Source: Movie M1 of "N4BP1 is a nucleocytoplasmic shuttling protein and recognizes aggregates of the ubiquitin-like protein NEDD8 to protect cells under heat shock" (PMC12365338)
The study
The authors examine the human protein N4BP1 (NEDD4-binding partner 1) in cultured human cells. They ask where in the cell it is located, how it is distributed, what physical nature its assemblies have, and whether it matters under stress.

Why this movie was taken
Most of the other images are of fixed, antibody-stained cells, so N4BP1 was fused to GFP to follow it in living cells without staining. 293T cells were transfected with an N4BP1-GFP plasmid and imaged on a confocal microscope. Green is N4BP1-GFP, the only marker shown; there is no DNA or membrane stain. No drug treatment is mentioned for this movie. It is a single panel with a 10 µm scale bar. A grey arrow, apparently added by the authors, marks a place to watch. No clock is printed. The methods state one image every 2 min for 30 min, but the file has about 41 distinct frames, so the exact timing is unsure.

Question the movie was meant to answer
How do the bright N4BP1-GFP bodies behave over time in living cells; do they stay as they are, or change in number, size, shape or position?

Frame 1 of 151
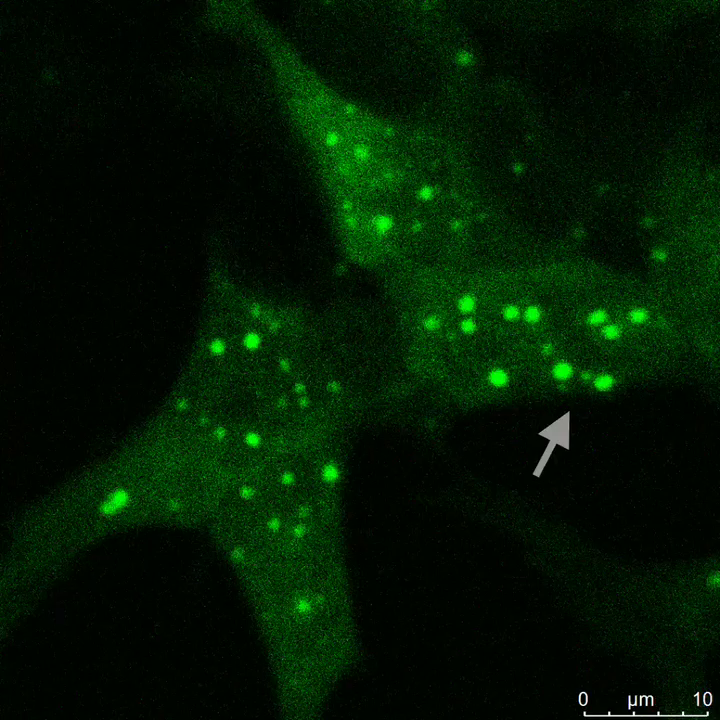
These 293T cells are making N4BP1-GFP from a transfected plasmid, and the protein exists in two pools: a dilute one spread through the cell body and into the tapering processes, and a concentrated one packed into discrete bodies. In other work, N4BP1 carries tandem KH domains, an RNase (NYN) domain and ubiquitin-binding regions, and N4BP1-GFP in HEK293T and HeLa cells forms mainly cytoplasmic granules, identified as P-bodies through the KH domains' association with the decapping scaffold EDC4 (PMC13586276). P-bodies are membraneless condensates. If liquid, such bodies fuse and round up under surface tension; solid aggregates would instead stick together without relaxing. Following them live tests which they resemble.

At the start the bodies are already assembled, without any reported drug. They range from faint specks to bright spots about 1.5 µm across, and most look round, as expected of droplets, though small aggregates or vesicles could look similar at this resolution. The arrowed cell holds about a dozen bright bodies, several closely paired; near the arrow, two large ones flank a small one. In the cell with long processes, one elongated body may be two touching or fusing. They could be P-bodies, but no P-body or DNA marker is shown, so I cannot assign every body to cytoplasm or nucleus, and overexpression may enlarge them.

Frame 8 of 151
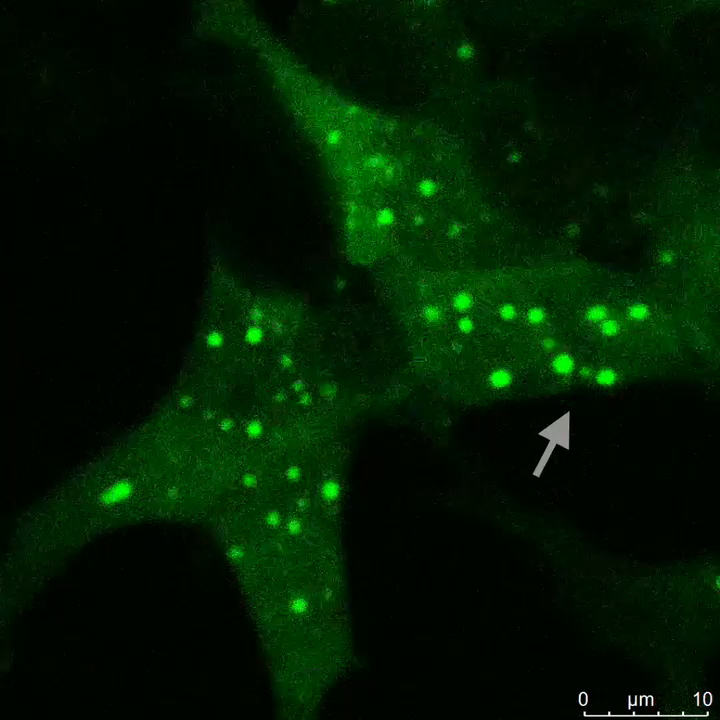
The N4BP1 bodies persist as discrete, mobile assemblies over this short interval, with no completed fusion, splitting or new assembly that I can identify. In the arrowed cell every bright body can be matched to its earlier self, shifted by well under a micrometre. The small body still lies between its two large neighbours, and one close pair has moved slightly apart, so proximity alone does not make bodies merge.

In the cell with long processes, a bright body at the edge moved about 1.4 µm toward the lower process while nearby bodies shifted slightly the other way. Whole-cell drift cannot explain that. Cytoplasmic flow, jostling or cytoskeletal transport could, and two time points cannot separate them. In the upper cell one body looks fainter and displaced, probably because it moved out of the focal plane.

The elongated body has a less distinct waist but has not rounded up. That fits slow, viscous fusion, but equally two stuck or overlapping bodies.

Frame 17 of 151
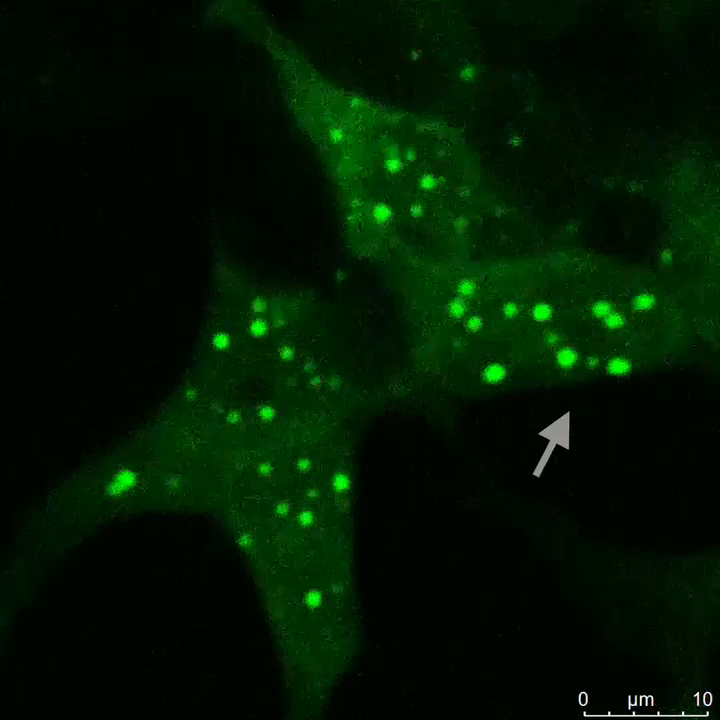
The N4BP1 bodies keep rearranging but stay separate. In the arrowed cell, one body moved about 2 µm relative to the frame and now sits tightly against two neighbours; all three remain distinct. The close pair farther along still nearly touches without merging, and the two large bodies beside the arrow have drifted apart with the small one still between them. Contact therefore does not bring rapid coalescence here. The bodies may be viscous, have a resistant surface, or lie at different depths.

In the cell with long processes, most bodies moved about 1 µm together with the cell edge, probably carried by the cell's own creep, since the upper cell's bodies shifted less. The elongated body again shows two unequal lobes, so its smoother outline earlier was probably tilt or focus rather than advancing fusion.

A bright body has appeared in the upper cell where fainter ones lay. Return to the focal plane is likeliest, though fusion or growth between frames is possible.

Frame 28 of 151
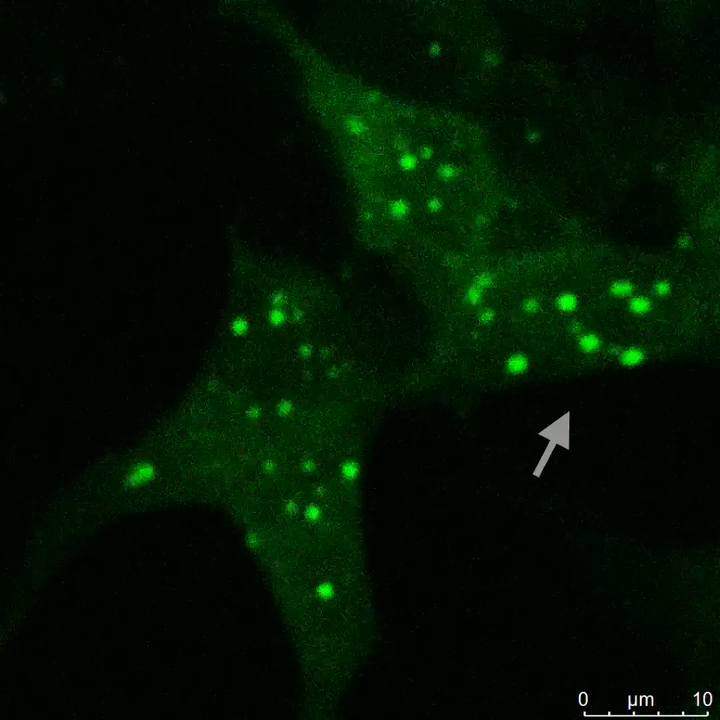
The N4BP1 bodies still mostly persist as separate assemblies, but their spacing shows motion within the cells. Nearly all bodies, even those in dim neighbouring cells, shift together by about 1.5 µm, which is mostly field drift. The lower group in the cell with long processes lags by up to about 1 µm, and the adjoining cell edge lags too, so local cell deformation probably carries these bodies.

In the arrowed cell, the close pair has separated from about 1.4 to 2 µm between centres, so contact had not welded it. The small body near the arrow now sits against one large neighbour. In the triplet, two bodies have drawn closer and appear bridged; this could be early fusion, adhesion or overlap, and only later rounding would favour fusion. The elongated body remains elongated, weakening the case for rapid liquid relaxation.

Bodies and diffuse N4BP1 dim together, more consistent with focus change or bleaching than with dissolution, which should feed the dilute pool.

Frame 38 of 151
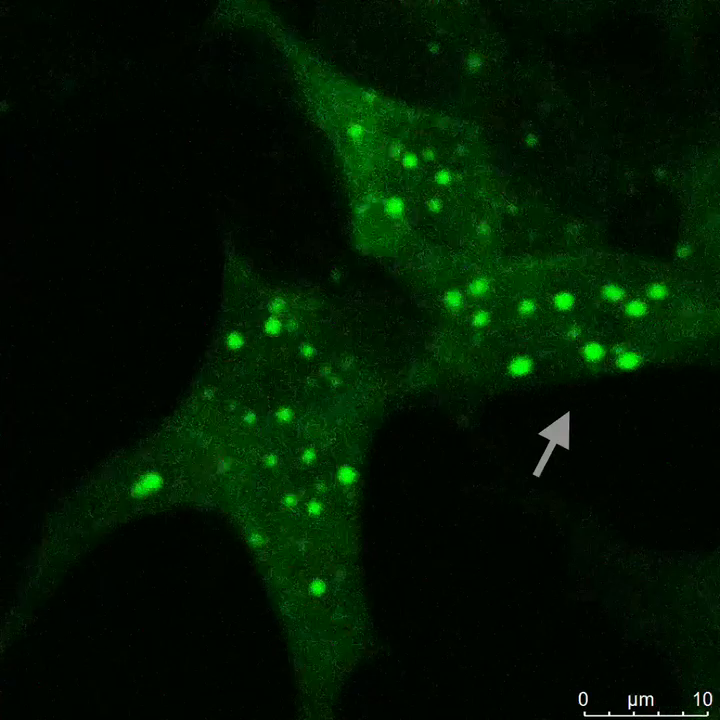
The N4BP1 bodies keep changing neighbours while holding their identity. In the arrowed cell, the pair that looked bridged has come apart into two round bodies about 2.2 µm apart, up from about 1.4 µm. That contact was therefore probably reversible touching or overlap in depth, which weakens my early-fusion reading. Near the arrow, the two large bodies on either side of the small one have moved closer, from about 3.6 to 2.9 µm, without merging. The elongated body still has two lobes.

In the cell with long processes, bodies near the top shifted by up to about 1 µm toward the cell centre while several lower ones moved the opposite way, so cell contraction or cytoplasmic flow probably carries them. In the upper cell, the corner facing its neighbours now has brighter diffuse N4BP1, probably because a thicker lobe entered the focal plane.

Bodies and diffuse pool have both brightened again, so bleaching alone cannot explain the earlier dimming; focus or detection changes fit better than new assembly.

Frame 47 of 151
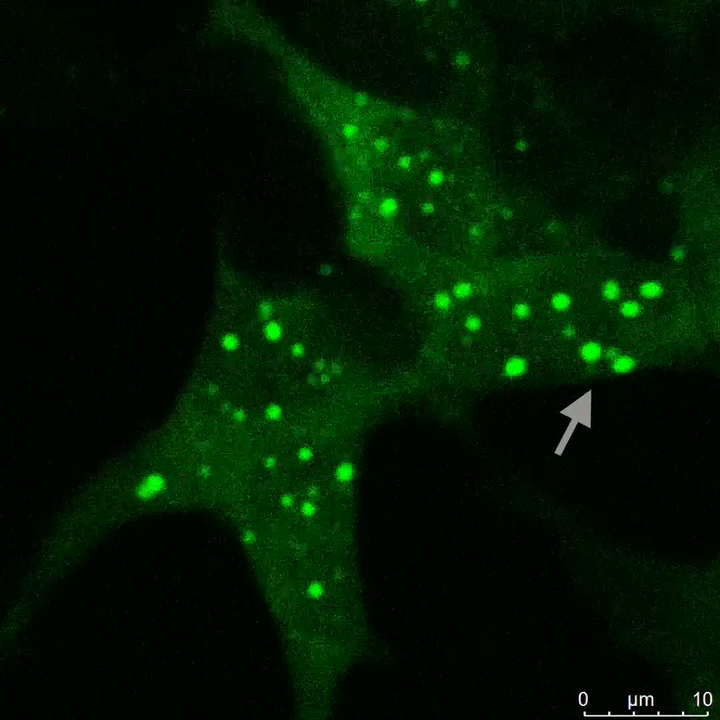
The N4BP1 bodies are still sorting through contacts without any completed merger that I can identify. The authors' arrow now points at the large-small-large trio in the arrowed cell, where the two large bodies have crept from about 2.9 to 2.7 µm apart. The small body still lies between them, so this looks like an approach, not yet a fusion. The pair that had separated to about 2.2 µm is back near 1.8 µm, while a neighbouring pair kept its spacing, which fits local jostling better than steady attraction.

One body at the far end of that cell, round before, now looks stretched. It could be deforming, overlapping an unseen neighbour or moving during the scan; the next frames should decide. The long-standing two-lobed body looks slightly more compact, but tilt could do that.

In the upper cell, a faint body brightened as a neighbour dimmed, and in the cell with long processes a cluster of small specks became clearer. Refocusing explains both more simply than growth or exchange of N4BP1.

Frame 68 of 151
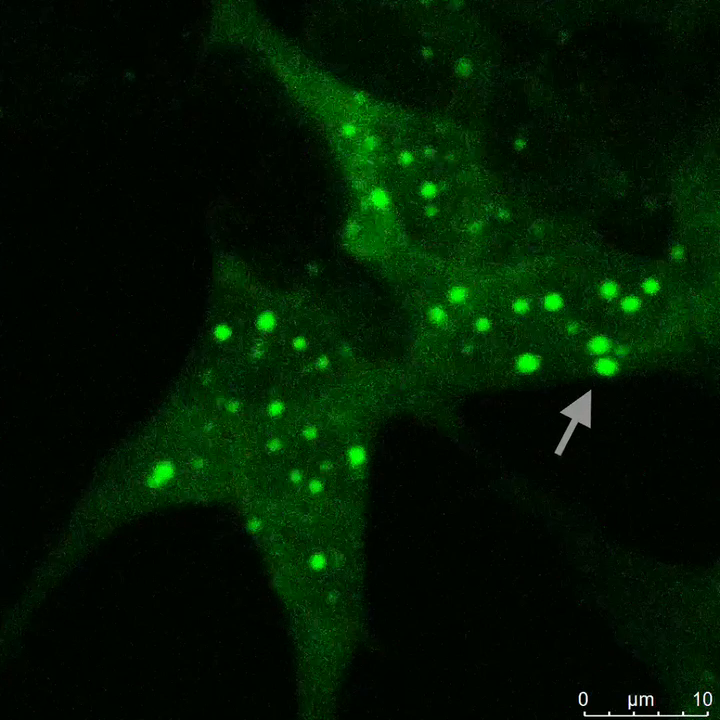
The N4BP1 bodies are closing on one another in places, and the clearest candidate for a merger is among the smallest. In the cell with long processes, the cluster of faint specks drew into an irregular clump, then gave way to one compact, brighter spot with a single faint speck apart from it. That sequence is what liquid-like coalescence would look like, although some specks may simply have left the focal plane.

At the arrow, the two large bodies have approached from about 2.7 to 1.8 µm between centres and nearly touch. The small body no longer separates them and lies to one side, so it was displaced, not obviously absorbed. At that cell's far end, the recently stretched body is round again. Its neighbour, elongated in most earlier images, turned and then rounded, from about 1.6 by 1.1 to 1.3 by 1.3 µm, keeping roughly the same volume. Surface tension in a fluid body would do that, though turning end-on could look the same. The two-lobed body still has not rounded.

Bodies in the lower process moved up to about 2 µm toward the cell centre, more than those above, so they are probably carried by contraction or flow.

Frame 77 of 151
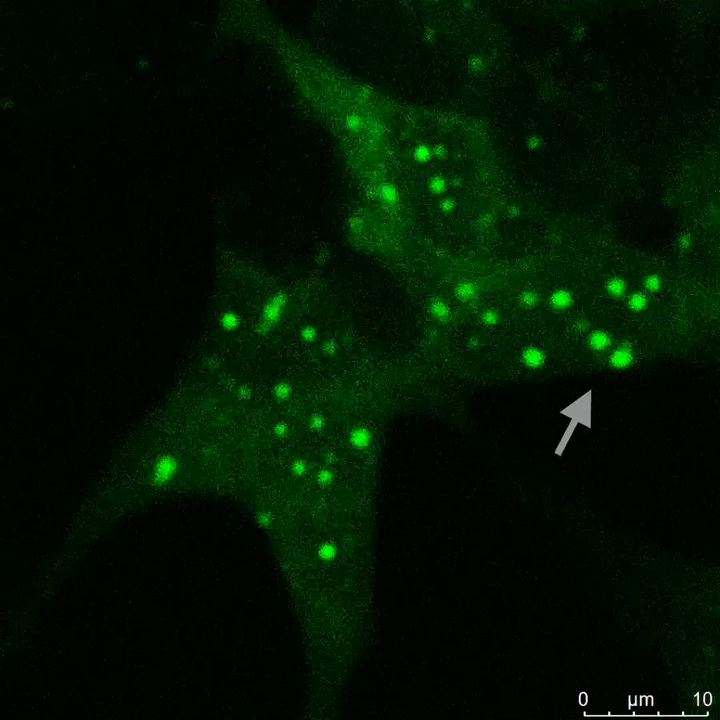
The N4BP1 bodies at the arrow are trading contacts instead of completing a merger. The two large bodies have moved back apart, from about 1.8 to 2.2 µm between centres, so their near-touch did not commit them to fusing. The small body, previously free to one side, now sits as a bump against the lower large one. It could be docked, overlapping in depth or starting to fuse, and only its disappearance into a rounder body would favour fusion.

In the cell with long processes, a large round body near the top has become an irregular streak, with its lower end reaching toward where faint specks lay. Contact with those specks, deformation, or movement during the scan could each produce this. The older two-lobed body has turned slightly but remains elongated, so it is still not relaxing quickly.

Many faint bodies and much of the diffuse N4BP1 have dimmed together, probably through a focus shift, so their loss is poor evidence for absorption or dissolution.

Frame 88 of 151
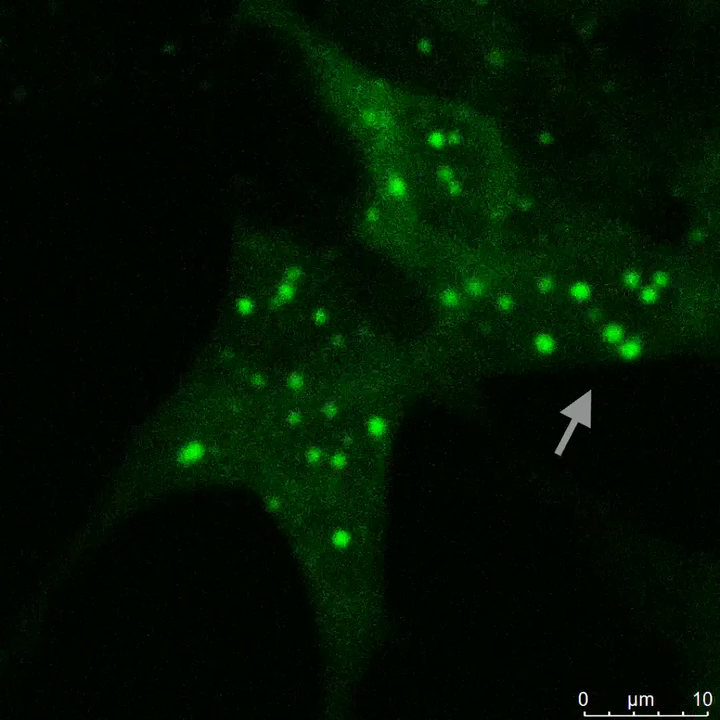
The N4BP1 bodies crowd closer together but stay countable, so contact still does not lead quickly to merger. At the arrow, the two large bodies have come back from about 2.2 to 1.9 µm between centres and nearly touch again. The small body docked on the lower one is now barely distinguishable; it may be fusing, or it may simply be hidden or out of focus. The trio at that cell's far end has tightened as well, its widest gap falling from about 3.0 to 2.3 µm, so local contraction or flow is probably pushing neighbours together.

In the cell with long processes, the irregular streak now resolves into at least two touching bodies with a faint tail. A chain of adhering or overlapping bodies therefore fits better than my earlier idea of one deformed droplet, although a split is possible. The old two-lobed body has turned, moved about 1 µm relative to its neighbours toward the cell centre, and looks plumper. It is still elongated, so rotation or slow relaxation could explain its new outline.

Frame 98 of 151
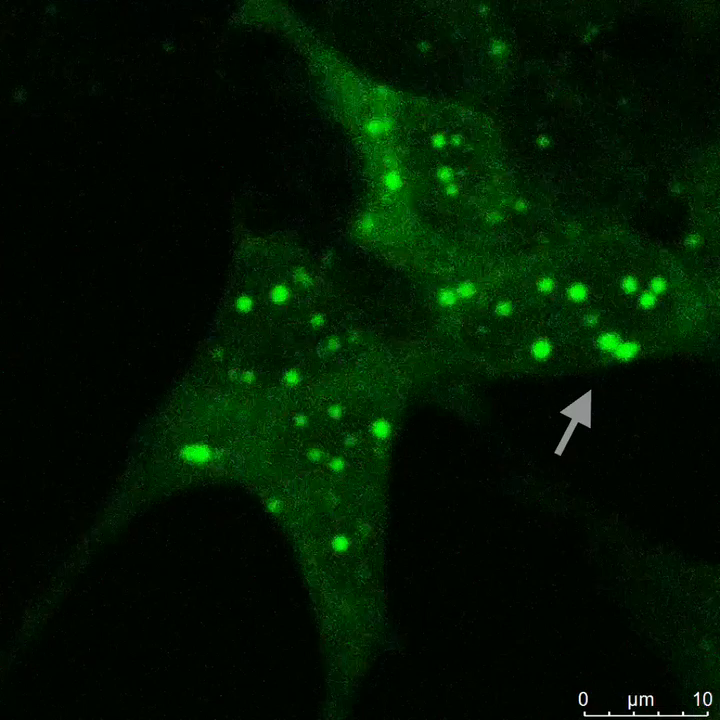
The N4BP1 bodies at the arrow have made their closest contact yet, and their outlines now join. The two large bodies went from about 1.9 to 1.6 µm between centres, but a waist remains, so this is contact or the very start of fusion, not a completed merger. The lower one bulges on its outer side, probably the small docked body in view again, which weakens my suggestion that it was fusing. Nearby, a pair closed from about 2.2 to 1.7 µm and touches, while the trio held its spacing, so bodies move locally rather than by uniform cell contraction.

In the cell with long processes, the touching chain separated into a round body and a fainter clump about 2.3 µm away, so that contact was reversible. The round body's tail has gone, perhaps absorbed or out of focus. The old two-lobed body turned and looks longer again, so its plumper outline was probably orientation, not relaxation.

Brighter diffuse N4BP1, with some bodies appearing and others fading, fits a focus shift better than new assembly.

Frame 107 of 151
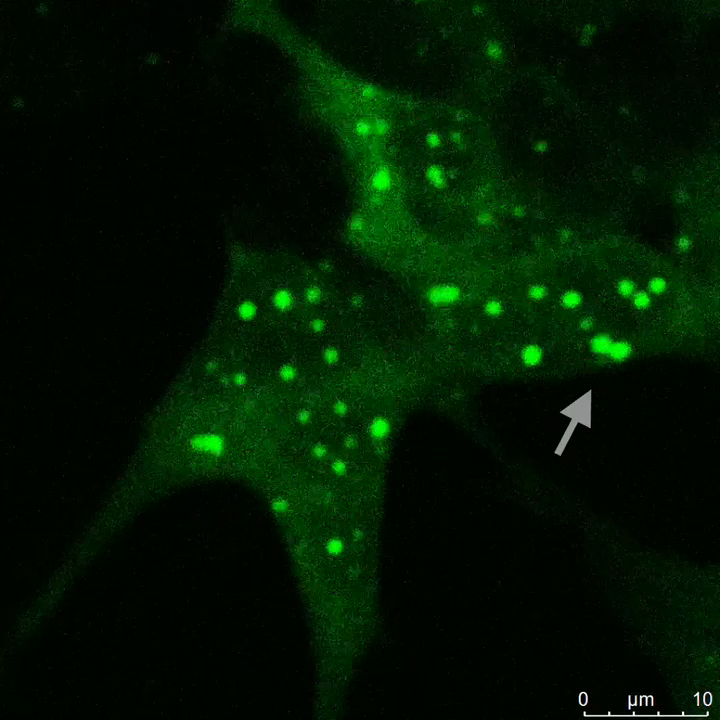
Two N4BP1 bodies in the arrowed cell, the pair near its end facing the other cells, now give the strongest sign of fusion between large bodies so far. They went from two touching spheres, about 1.7 µm between centres, to one smooth rod about 2.6 µm long with almost no waist. Liquid droplets pass through such a shape as a neck fills and surface tension pulls the joined body toward a sphere. Overlap in depth could mimic it, so rounding in later frames is the test.

The large bodies at the arrow stay joined at about 1.6 µm with their waist intact, so contact does not proceed at the same pace everywhere. In the upper cell, one pair tightened from about 1.5 to 0.9 µm and its outlines merged, while another joined shape resolved into two bodies about 1.5 µm apart, so apparent joining can still reverse.

The old two-lobed body remains elongated with unequal lobes, which suggests slow relaxation, adhesion without fusion, or a less fluid interior.

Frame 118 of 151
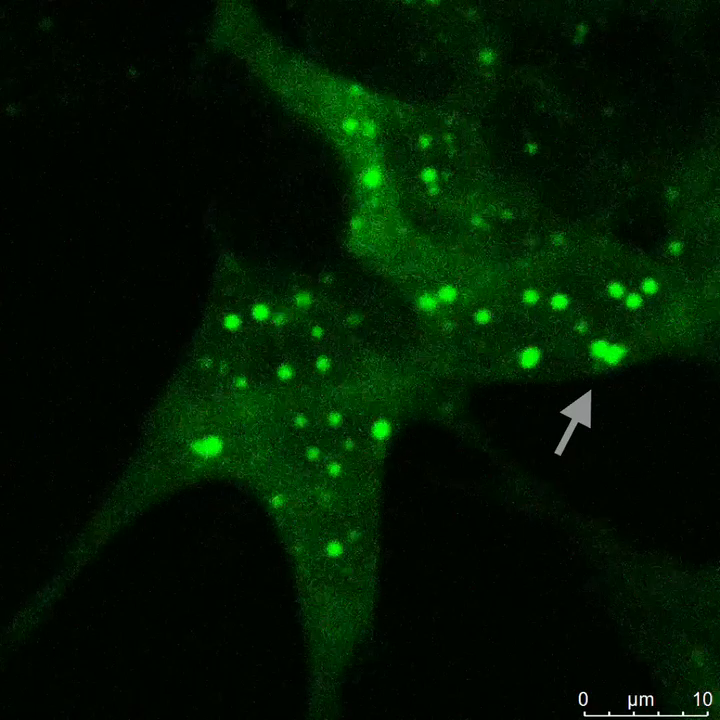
The N4BP1 body pair that I called the strongest sign of fusion has come apart. In the arrowed cell, the smooth rod near the end facing the other cells is again two round bodies about 1.7 µm between centres, their spacing before the rod formed. The rod was therefore probably overlap in depth or reversible contact, since a filled neck between liquid droplets should round up, not split. In the upper cell, the tight pair likewise loosened from about 0.9 to 1.2 µm.

The two large bodies at the arrow went the other way, closing from about 1.6 to 1.2 µm into a shorter, lumpy mass with a shallower waist. This is now the best fusion candidate, but it could be overlap too; an extra bulge may be the small companion. The old two-lobed body now tapers like a teardrop, either because its smaller lobe is slowly draining into the larger or because it has tilted. Contact thus remains frequent, with coalescence slow or rare.

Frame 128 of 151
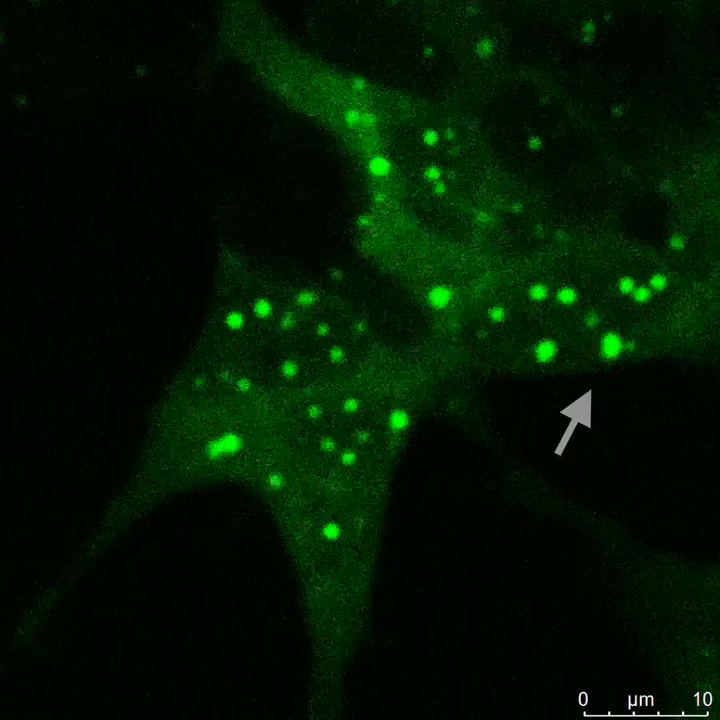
Two pairs of N4BP1 bodies in the arrowed cell now look like single bodies, which coalescence would produce, but so would overlap in depth. The pair that had formed and lost a rod is replaced by one nearly round body about 1.8 µm across, larger than either parent. At the arrow, the two large bodies have become one smooth oval, about 1.7 by 2.1 µm, with no waist; the small companion remains separate beside it.

Both changes finished between two consecutive images, so no intermediate was caught. Two details temper fusion. The oval at the arrow is stretched almost at right angles to the line that joined the two bodies, whereas a droplet relaxing in place should stay longest along that line; the pair may have turned first, or one body may lie partly behind the other. Each pair also lost about 30% of its in-focus area while unjoined bodies kept theirs, and two equal spheres becoming one should lose only about a fifth. Persistence would favour fusion.

The old two-lobed body has turned and shows both lobes again, so its teardrop shape was probably tilt, not draining. Bodies therefore differ in fluidity, or that pair is merely attached. My view that coalescence is rare may need softening.

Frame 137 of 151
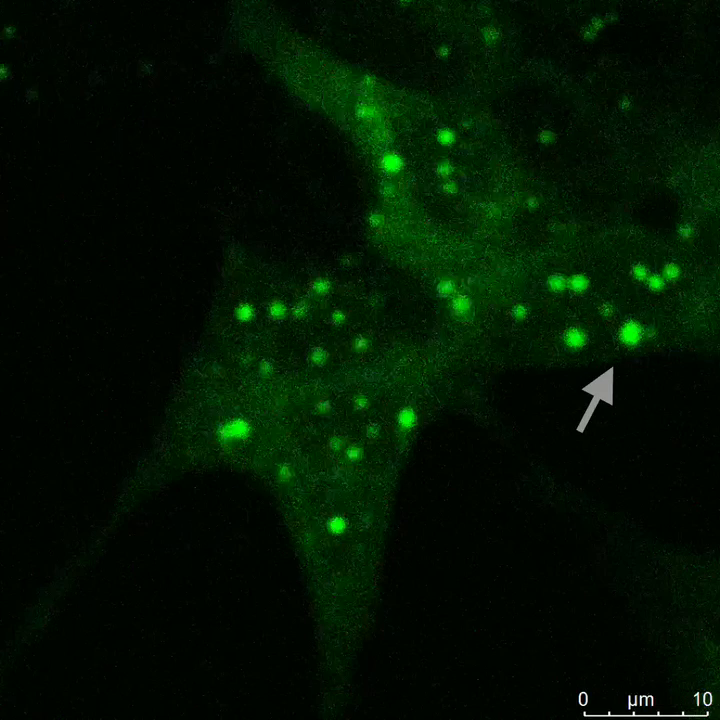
The N4BP1 bodies now separate a likely real merger from a false one. In the arrowed cell, the body that I called a possible coalescence, near the end facing the other cells, is again two bodies about 1.8 µm between centres, close to their earlier spacing. That was probably overlap in depth, so I withdraw it as a fusion.

At the arrow, the joined body has persisted, at about 1.7 by 1.9 µm, with no waist and no second large body emerging, while its small companion stays faintly beside it. Most bodies dimmed and lost in-focus area as the focus shifted, but this one kept nearly all of its own, as a thicker, merged body would, unless it merely lay closer to the new focal plane. Its outline is slightly rounder, but so is that of a large neighbour that joined nothing, so this rounding is weak evidence of surface tension. Fusion remains the best reading here, without excluding overlap.

A nearby pair closed from about 2.4 to 1.7 µm and touches without merging. The old two-lobed body looks plumper, but its tilt has misled me before. Coalescence therefore seems possible but infrequent.

